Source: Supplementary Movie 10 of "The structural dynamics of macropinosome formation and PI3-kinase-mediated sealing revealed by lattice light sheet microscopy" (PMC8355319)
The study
The authors film living mouse macrophages in 3D to follow the plasma membrane and PI3-kinase (PI3K) activity during ruffling and macropinocytosis, the uptake of extracellular fluid into large vesicles called macropinosomes.

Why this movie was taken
It is a side view of one cropped region of a fetal liver macrophage; no drug or added stimulus is stated for it. The cells stably express Mem-mNG (mNeonGreen on the plasma membrane) and AktPH-mSc (mScarlet-I on the Akt PH domain, which binds the PI3K products PIP3 and PI(3,4)P2). Left: membrane isosurface, shown in blue, which hides what lies inside. Right: the same membrane as a see-through mesh, with AktPH-mSc inside it in a magenta-hot scale (white is brightest). These are computer renderings, so the colours are not the fluorophore colours. One volume about every 8 s; the printed clock (min:s) runs from 00:00 to 13:18. Region 27 x 22 x 16 µm; no scale bar.

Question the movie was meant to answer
How does the shape of the membrane change over time, and where and when does the AktPH signal appear relative to it?

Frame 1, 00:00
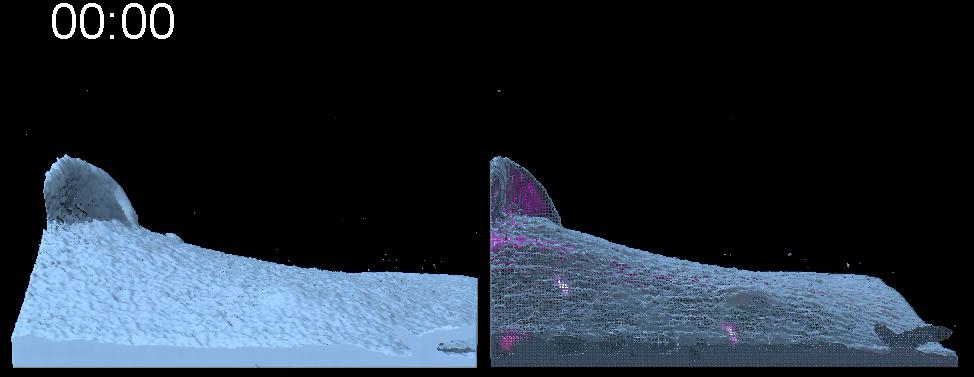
This macrophage continually samples its surroundings by macropinocytosis. Branched actin, driven by Rac and Arp2/3, pushes the plasma membrane up into sheet-like ruffles, and some ruffles curl or close into cups that seal fluid inside. From other work, PI3K makes PIP3 in ruffles and cups, and PIP3 and its product PI(3,4)P2 recruit effectors that help shape and close them (PMC4310286); the lipids are usually lost as the new macropinosome matures. AktPH-mSc reports these two lipids, so the movie can show whether PI3K activity precedes, accompanies or follows each change in membrane shape.

At the start the cell is active at two separate places. A tall, curved ruffle stands on the thick part of the cell body, and a low flap with little AktPH stands at the thin margin; the dorsal surface sloping between them is almost free of protrusions. AktPH already fills much of the tall ruffle and collects around its base, so PI3K products are present there, though their onset was before filming. A few compact AktPH spots also lie lower in the cell, away from any ruffle. They may be recently internalised vesicles or signalling patches on the ventral membrane; one frame cannot separate these. No newly closed cup is evident in this view.

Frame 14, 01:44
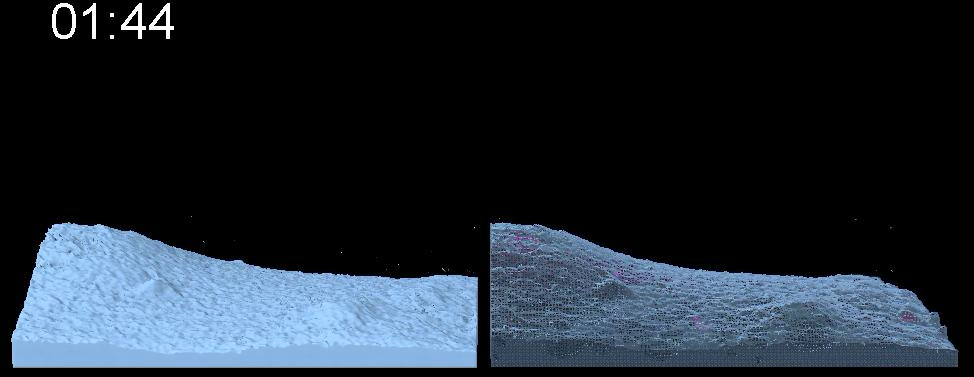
The macrophage takes its tall ruffle apart within about a minute, while PI3K products linger at the site. By 00:16 the sheet has folded into facing walls. These break into spikes and lobes by 00:32 and give way to a leaning arm at 00:48; by 00:56 the site is nearly flat. A new, smaller lobe then swells in the same place, filled with AktPH at 01:12, and is gone by 01:36. AktPH is brightest just beneath the collapsing walls at 00:24–00:48. The authors read the brightest reporter signal in this movie as lipid made on macropinosomes just after they close, so the folding walls may have trapped fluid, although no sealed vesicle is resolved. Signal in the later lobe could be renewed PI3K activity rather than a remnant of the first ruffle's.

On the thin region the order differs. The AktPH-poor flap has largely sunk by 00:32, and the reporter rises there as it sinks, peaking near 00:48. A second low ruffle beside it at 00:48–01:04 and a small mid-slope ruffle from 01:20 hold AktPH while they stand. All have largely subsided by 01:44. The deeper AktPH spots drift through the cell, which fits small internal vesicles better than fixed ventral patches.

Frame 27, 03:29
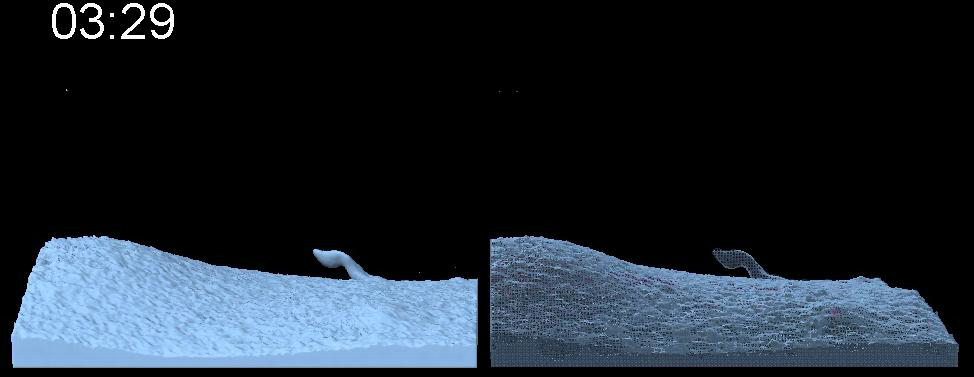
The macrophage makes two new ruffles that differ sharply in PI3K signalling. At the near edge of the region, a fold begins by 02:01, arches over a hollow by 02:17 and is mostly gone by 02:41, with almost no AktPH. The crop cuts through it, so whether it closed as a cup cannot be judged. On the far side of the thin region, a small bump stands by 02:09 with barely any AktPH and grows into a rounded ruffle as the reporter enters it from 02:17. AktPH is strongest at 02:33–02:41, falls by 02:49 and is undetectable by 02:57, while the dome still stands.

Protrusion therefore begins before detectable PI3K products and outlasts them here. A thin flap with little AktPH extends beside the dome from 02:49 and lifts into a bent arm by 03:29, as the dome itself sinks away. A view of the same cell from above places both at a gap opening along the cell's far margin, so the arm may be a thin sheet at a withdrawing edge rather than a macropinocytic ruffle. Lipid phosphatases probably removed PIP3 and PI(3,4)P2 from the dome. No AktPH-ringed vesicle appears beneath it, so this ruffle may have ended without uptake.

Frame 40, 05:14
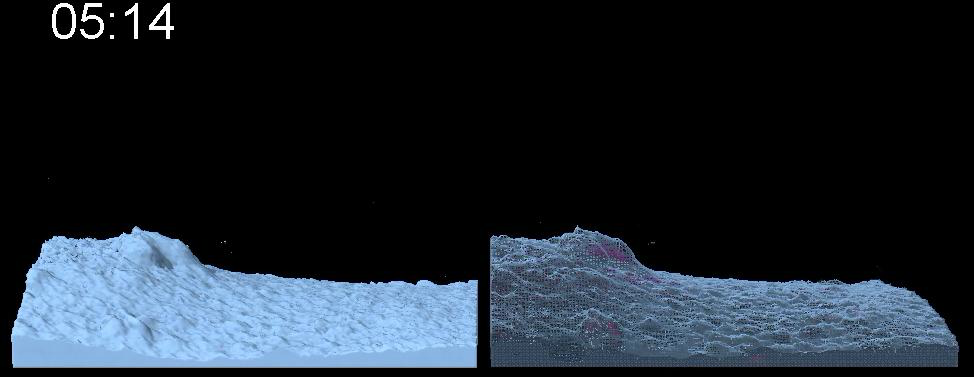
After a quiet spell of about a minute, the macrophage restarts ruffling on its thick cell body and probably takes up its first macropinosome of the recording. A small bump on the shoulder at 04:42 swells into a rounded dome by 04:50, both with little AktPH; seen from above, the membrane forms a hollow ring there at 04:58. By 05:06 the dome is sinking into a ridge and AktPH beneath it jumps about fourfold within one volume, then eases by 05:14. The authors record a macropinosome forming in this cell at 05:06. Protrusion therefore begins before detectable signalling, and the main rise comes as the dome folds down. The hollow beside the ridge at 05:14 may be a trace of this uptake, although no sealed vesicle is resolved. Small AktPH-containing ruffles also appear lower on the same slope at 05:14, so activity restarts at two sites.

The bent arm is gone by 03:45. From about 03:53 to 04:26 a rod-like, Mem-mNG-positive body with little AktPH hangs apparently unattached above the slope, then disappears. It is probably a shed fragment or a protrusion on an unresolved tether.

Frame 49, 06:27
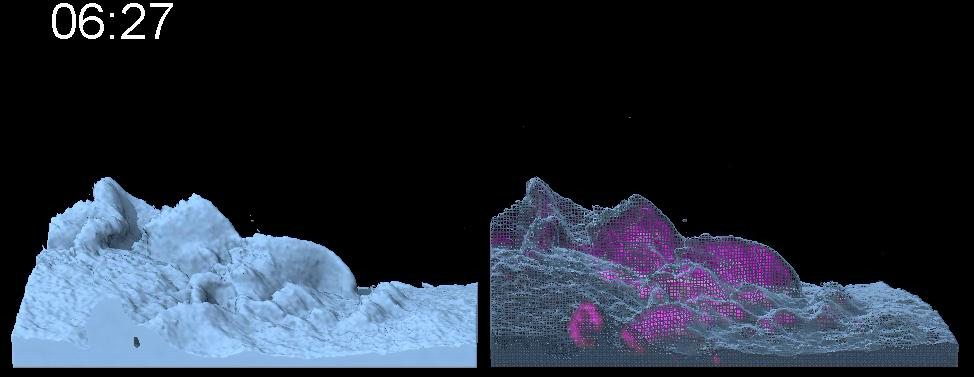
The macrophage enters its strongest ruffling burst so far, and a macropinosome it has just taken up probably lights up beneath it. The hollow seen at 05:14 flattens by 05:22. From 05:30 compact AktPH bodies brighten just below the shoulder and reach the top of the scale by 05:38. The authors read this signal, which they mark at 05:55, as PI3K product made on a macropinosome after closure, and its onset about 25 s after the dome folded down fits that. Over these bodies the shoulder curls up from 05:30 and broadens into a tall sheet by 05:55, its upper part almost empty of AktPH; signal fills the downslope half only at 06:11. Bright signal at the sheet's foot therefore need not belong to the sheet, whose own signalling comes later.

On the thin region a low fold and AktPH appear together at 05:22 and grow into a knob by 05:46, so neither can be said to lead. More AktPH-filled ruffles follow downslope, including a broad dome at 06:27, as the upslope sheet twists into a peak with little reporter. Excitable PI3K–actin feedback could spread this way, though separate starts also contribute.

At 06:27 an AktPH-lined, partial ring appears inside the near-edge swelling, a second cup or macropinosome candidate. The crop exposes a small cavity beside it, but sealing is unproven.

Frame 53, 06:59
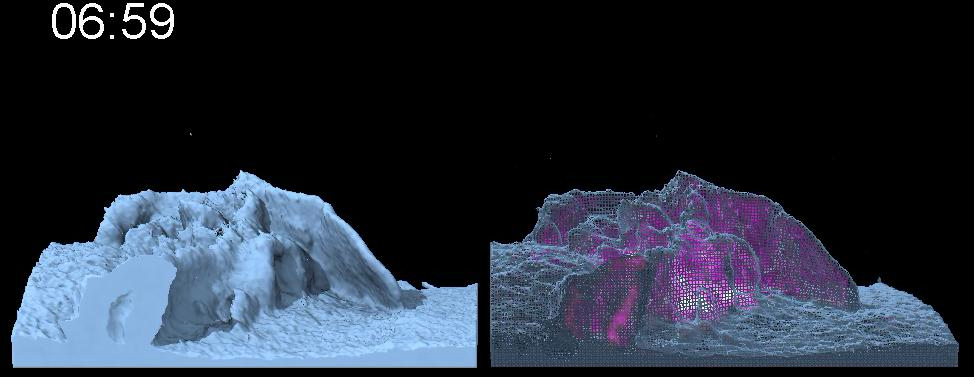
The macrophage merges its scattered ruffles into one large folded complex, with PI3K products present through most of it. The broad AktPH-filled dome lengthens downslope and joins its neighbour as a continuous sheet by 06:43, keeping AktPH throughout as it extends. In front of it, small mid-slope ruffles swell into lobes and then upright walls by 06:59, leaving recesses between them and the sheet. Active actin patches have probably spread and joined, and facing walls like these could trap fluid.

AktPH becomes brightest low among the mid-slope walls at 06:51–06:59. The authors assign this signal to macropinosomes that have just closed, and from above it forms a compact cluster that includes ring-like outlines. Small pockets among the folds have therefore probably sealed, although this side view resolves no single closure and overlapping walls may add to the signal. The upslope peak, which held little reporter, sinks and broadens as the AktPH-rich ruffles grow, so strong growth now goes with strong signalling.

The near-edge swelling also enlarges into a tall lobe. Its AktPH partial ring gives way to two separated bands from 06:35, the downslope one brighter, while a larger hollow opens at the cut face by 06:43. This looks more like an expanding cup or fold than the shrinking macropinosome one might expect after closure.

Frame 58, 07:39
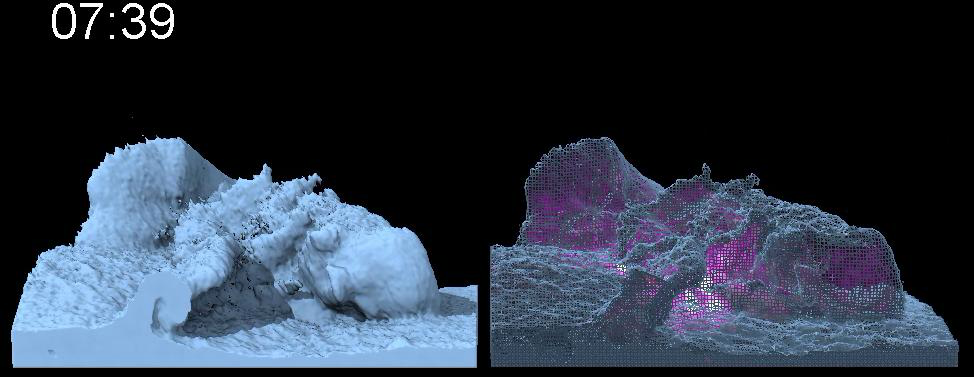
The macrophage splits its large ruffle complex: the middle crumples while both ends grow, and PI3K products redistribute with them. Upslope, a wall curls up from 07:15 and stands as a tall, AktPH-containing ruffle by 07:39. At the opposite end, the long sheet loses its straight crest and rounds into a broad lobe, also holding AktPH. Between them the crest becomes ragged and spiky with little reporter at its tips, probably as actin support there is lost.

Mid-slope AktPH stays brightest low down and breaks into compact patches by 07:39. From above, this cluster contains several small, closely packed rings by 07:31, so it probably consists largely of new macropinosomes left as the ruffles crumple. The recess beside it narrows to a round opening at 07:15–07:23, then is lost among folding walls; that could be another closure, but the opening cannot be matched to one ring.

In the near-edge lobe, the AktPH bands join into a branched patch at 07:15, then largely fade by 07:31 as the lobe sinks and bends over. Its cavity persists, enclosed in the cut plane. A sealed macropinosome losing PIP3 is possible, as is a fold open beyond the crop.

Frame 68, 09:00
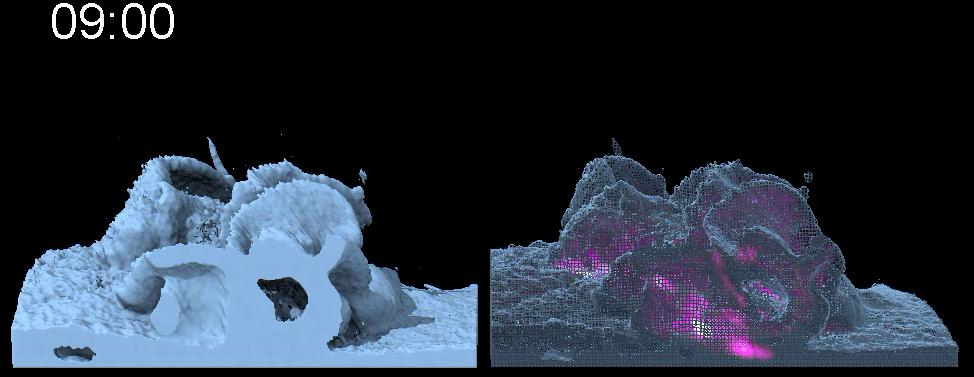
The macrophage now builds its clearest cup and appears to close it, at least in the cut plane, above macropinosomes it has already taken up. A broad sheet rises by 07:56 and opens into a large bowl by 08:20, with little AktPH in its rim and bright signal beneath its floor. The authors mark the bright signal at 08:12 as macropinosomes that have already closed, and from above it contains rings, so it is not simply the floor of this bowl. The bowl crumples from 08:36. A new fold arches up at its near side and its downslope wall stands upright; the gap between them narrows by 08:44 and is bridged by 09:00. AktPH persists beside and below the enclosed cavity, which is probably a nascent macropinosome, although an opening beyond the crop remains possible.

A separate AktPH patch at the foot of the upslope ruffle resolves, from above, into three touching rings by 08:36, the clearest new macropinosomes so far. Above them the tall ruffle hollows into an open, AktPH-poor rim. The earlier near-edge cavity shrinks to a slit and is gone by 08:04 without gaining an AktPH ring, so uptake there stays unproven. Deep in the thick body, an AktPH-poor cavity enlarges at the cut face, perhaps an older macropinosome.

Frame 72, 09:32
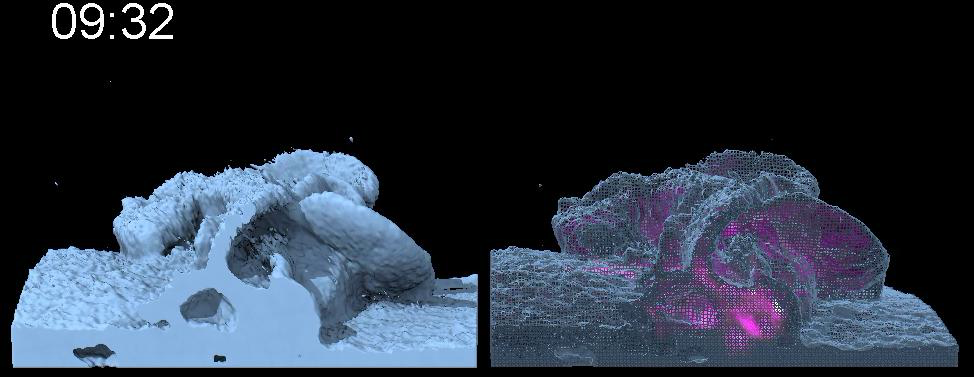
The macrophage encloses a second pocket of fluid and immediately builds another cup above the first. The upslope recess, open under its arching fold at 09:00, is sealed off in the cut plane by 09:16 and persists to 09:32 with AktPH beside it: a good macropinosome candidate, although it may open beyond the crop.

The cavity bridged at 09:00 shrinks to a slit by 09:16 and is gone from the cut face by 09:24. It may have moved behind the cut, collapsed, or emptied. AktPH stays bright at its former site, as expected if PI3K products are made on vesicles after they close, though this view does not show whether the signal belongs to that cavity.

Over this site, two walls rise by 09:16 and deepen into a cup by 09:32, its upslope wall overhanging. AktPH is again strongest beneath the cup, where newly closed vesicles probably lie, rather than in its walls. A broad sheet containing weaker AktPH also extends downslope. At the upslope ruffle's foot, the three ringed macropinosomes lose about 70% of their AktPH between 09:00 and 09:32, and two of them appear from above to merge, while their membrane rings remain. Shedding PI3K products in this way fits maturation.

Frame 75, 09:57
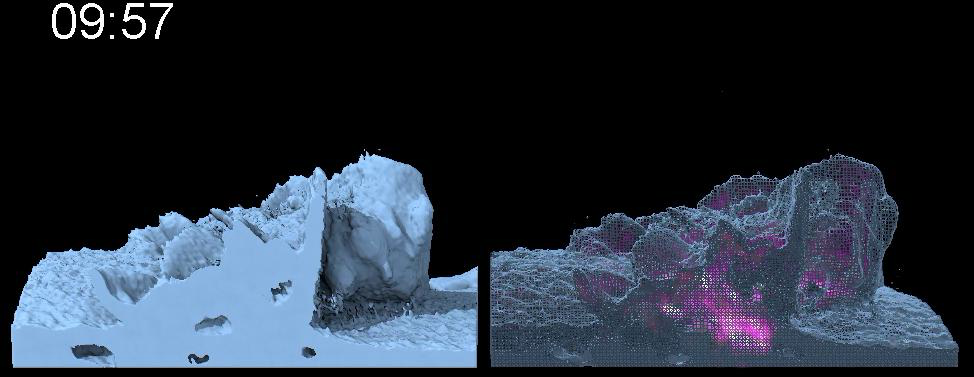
The macrophage folds its new cup shut in the cut plane within about 8 s, and PI3K products persist around the site. By 09:41 the overhanging walls have merged, leaving a small internal cavity; this lengthens by 09:49 and shrinks to a ragged remnant by 09:57. Fluid was probably trapped, but movement through the cut plane or an opening beyond it could give the same sequence. AktPH stays brightest below the cavity and spreads upslope as a broad patch. From above, this patch is a crowd of compact bodies and rings, so much of it probably lies on recently closed macropinosomes rather than on the cup now folding.

The older upslope pocket flattens and shrinks, which fits a macropinosome losing fluid or leaving the plane. AktPH still lies beside it. The ringed cluster farther upslope has lost nearly all its AktPH by 09:41, roughly 90 s after it became bright.

Downslope, the sheet rears into a tall, steep wall, and a thin blade rises beside it by 09:57, framing a deep, open recess with only patchy AktPH. Upslope, the large ruffles sink into smaller AktPH-containing lobes, and a shallow new bowl opens on the shoulder, so ruffling continues on both sides.

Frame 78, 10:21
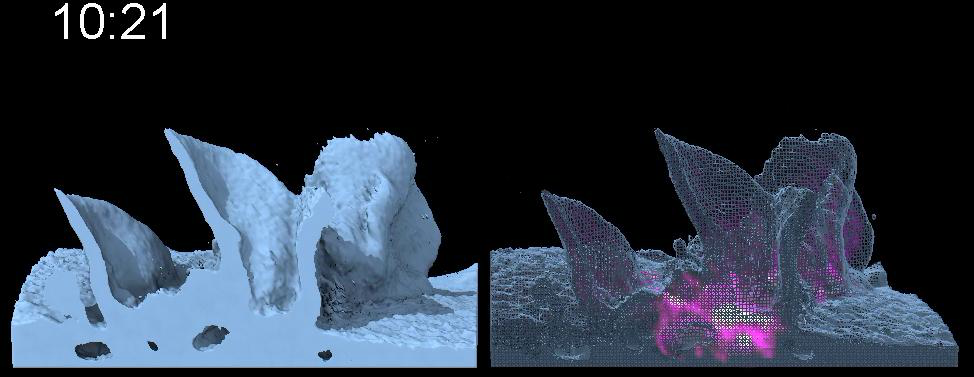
The macrophage throws up two tall, thin sheets within about 24 s, and the larger one forms a deep open cup over a crowd of AktPH-bright vesicles. A wall arches upslope by 10:05, thins as it extends by 10:13, and by 10:21 faces the downslope wall across a deep well. AktPH brightens and spreads beneath this well, while the sheet itself carries little. From above, the brightening signal lies in a compact mass edged by rings, so it probably reports recently closed macropinosomes more than a PI3K-rich cup floor. Actin is probably extending the sheet with little PI3K product along its edge.

The internal cavity, only a ragged remnant at 09:57, lengthens at 10:05, and the new well occupies its place by 10:13. The folded cup therefore probably reopened or stayed connected outside the cut plane. The older upslope pocket also rounds up and enlarges by 10:21, with AktPH beside it, which argues against steady fluid loss.

On the shoulder, the shallow bowl becomes a second pointed sheet with weak AktPH low in it, as the small ruffles between the sheets sink.

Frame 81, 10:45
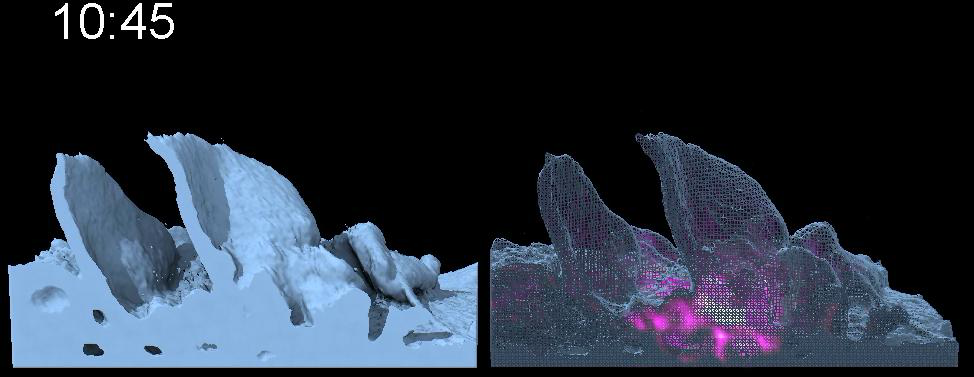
The macrophage collapses the downslope wall of its deep cup while both sheets farther upslope stay up, so the well is dismantled rather than closed over. The wall sinks by 10:29, topples downslope by 10:37 and lies as low folds by 10:45, leaving a narrow cleft in place of the well. Weak AktPH in the wall fades as it falls, probably with loss of actin support. The folded wall narrows the recess beyond it too, but that recess has little AktPH and no proven seal.

AktPH stays bright beneath the standing sheet as the cup above it is lost, as expected if much of the signal sits on vesicles already inside. At 10:29 it forms a ring around the older upslope pocket, the clearest macropinosome yet in the cut plane. The pocket then flattens to a slit, nearly gone by 10:45, as the ring breaks into patches, consistent with shrinkage or movement out of the cut plane.

The shoulder sheet grows taller with little AktPH, while a small AktPH-containing ruffle rises between the sheets.

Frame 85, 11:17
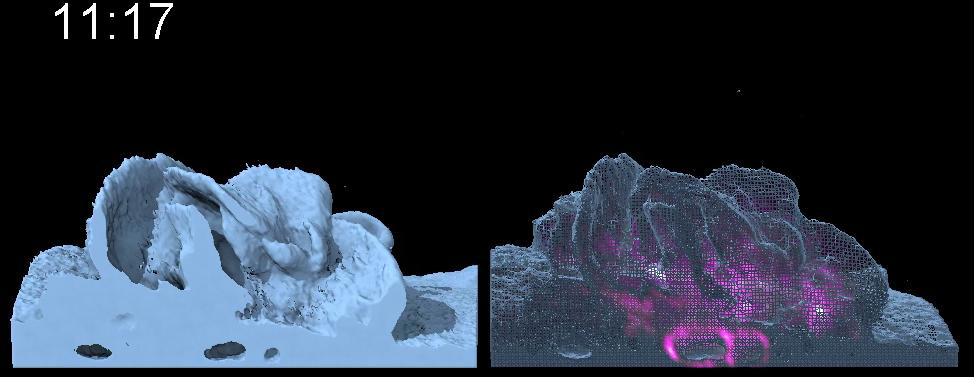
The macrophage now shows its clearest internal vesicles in the cut plane: two neighbouring deep cavities, the larger clearly ringed by AktPH at 11:17. A slit there at 10:53 widens by 11:01 as patches gather around it, and these resolve into the ring. The cavity probably swelled, perhaps by vesicle fusion, or moved into the cut plane. PI3K products are thus present on an internal macropinosome, while an AktPH-poor cavity farther upslope fits an older one.

Above, the shoulder sheet straightens and curves toward its neighbour, framing a deep bowl by 11:01. Instead of meeting it, the larger sheet shrinks to a stump at the cut face as its remaining crest folds over, so the bowl stays open, with AktPH low in the stump. Downslope, a slit between the toppled folds narrows by 11:01, and a compact AktPH spot appears beside it; a broad new lobe then rises there, bright with AktPH by 11:17. Because folds already lay over the spot, it could mark a small closed pocket as well as signalling that leads the lobe.

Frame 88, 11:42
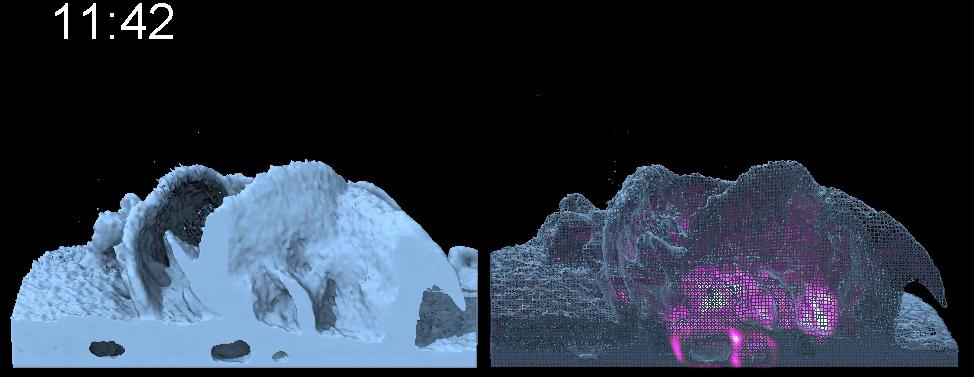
The macrophage extends its downslope lobe into an overhanging sheet and roofs over the recesses behind it, while PI3K products stay concentrated low down. The lobe pushes steadily downslope, and by 11:42 its edge has arched into a hook above the thin region. AktPH forms a bright compact patch at its base from 11:25, but the advancing edge carries little. From above, this patch contracts from a ring at 11:17 into a bright round body, so it is probably a new macropinosome rather than the signal driving the sheet.

Between the lobe and the stump, the folded crest spreads into a broad canopy over smaller folds and pockets. AktPH brightens at the floor of these pockets by 11:42, again among vesicle-like bodies seen from above, while pockets at the cut face remain open. On the far side, an AktPH ring beneath a narrowing cup also becomes brightest at 11:42, so uptake probably proceeds at several sites. The shoulder sheet crumples at 11:25, then curls into an open, AktPH-poor hood.

Below, the two neighbouring cavities persist with AktPH around them, strengthening the macropinosome reading. Their signal becomes patchier and strongest where they adjoin, perhaps where two labelled membranes lie close together; no fusion is visible. The upslope cavity remains AktPH-poor.

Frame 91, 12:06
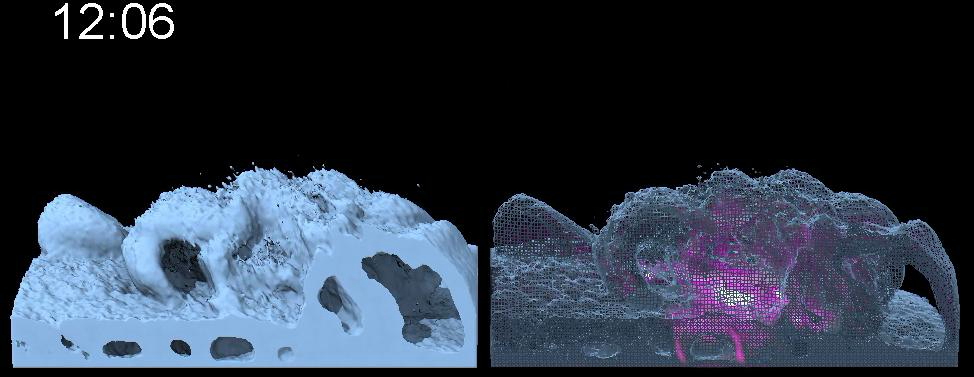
The macrophage brings its overhanging sheet down onto the thin region, enclosing a large chamber in the cut plane, while the hood on the shoulder tightens its mouth. The hooked edge reaches the surface by 11:50, and the chamber widens by 12:06 as a smaller recess beside it also becomes enclosed. Little AktPH lines the large chamber, and the bright patch at the sheet's base fades. Fluid capture is plausible, but the chamber could still open beyond the crop, and it gains no AktPH ring.

The hood's rim thickens and curls inward, shrinking a wide mouth to a small round opening by 12:06. It contains little AktPH, so strong signalling is not evident during this constriction. Farther upslope, a new blunt ruffle rises with weak AktPH.

The canopy breaks into a rough, lumpy crest, yet AktPH beneath it is at its brightest around 11:50. The authors mark this as signal on macropinosomes that have just closed, so uptake under the canopy has probably succeeded even though the crop hides the closures. The ring around the deep cavities dims, especially where they adjoin, as expected for maturing macropinosomes. Additional small, AktPH-poor cavities enter the cut plane upslope.

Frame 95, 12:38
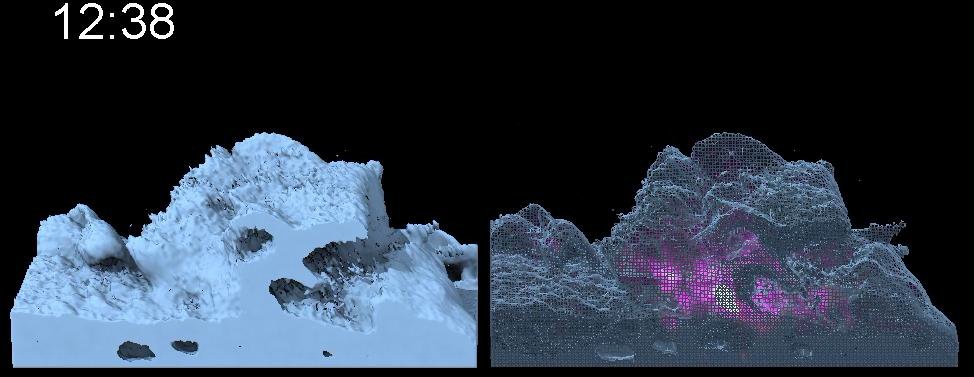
The macrophage builds a new deep cup over its crowd of AktPH-bright vesicles. From the canopy, a sharp sheet rises by 12:14, then arches downslope; by 12:38 it forms a thick roof over a branching recess, still open downslope. AktPH gathers around the recess floor in bright patches, while the roof carries little. From above, these patches lie among small ringed and compact bodies, so signal on the cup floor cannot be separated from signal on macropinosomes below it; actin probably extends the roof with little PI3K product at its edge. A smaller pocket also appears in the cut face just upslope.

The large downslope chamber shrinks steadily and is gone by 12:30 without an AktPH ring. It may have collapsed or moved out of plane, so fluid capture is unproven. The hood crumples by 12:14 rather than visibly sealing.

Deep below, the AktPH ring fades by 12:22, while its cavity remains until 12:30 and is almost gone by 12:38. PI3K products therefore disappear before the cavity, supporting a maturing macropinosome that shrinks or leaves the plane.

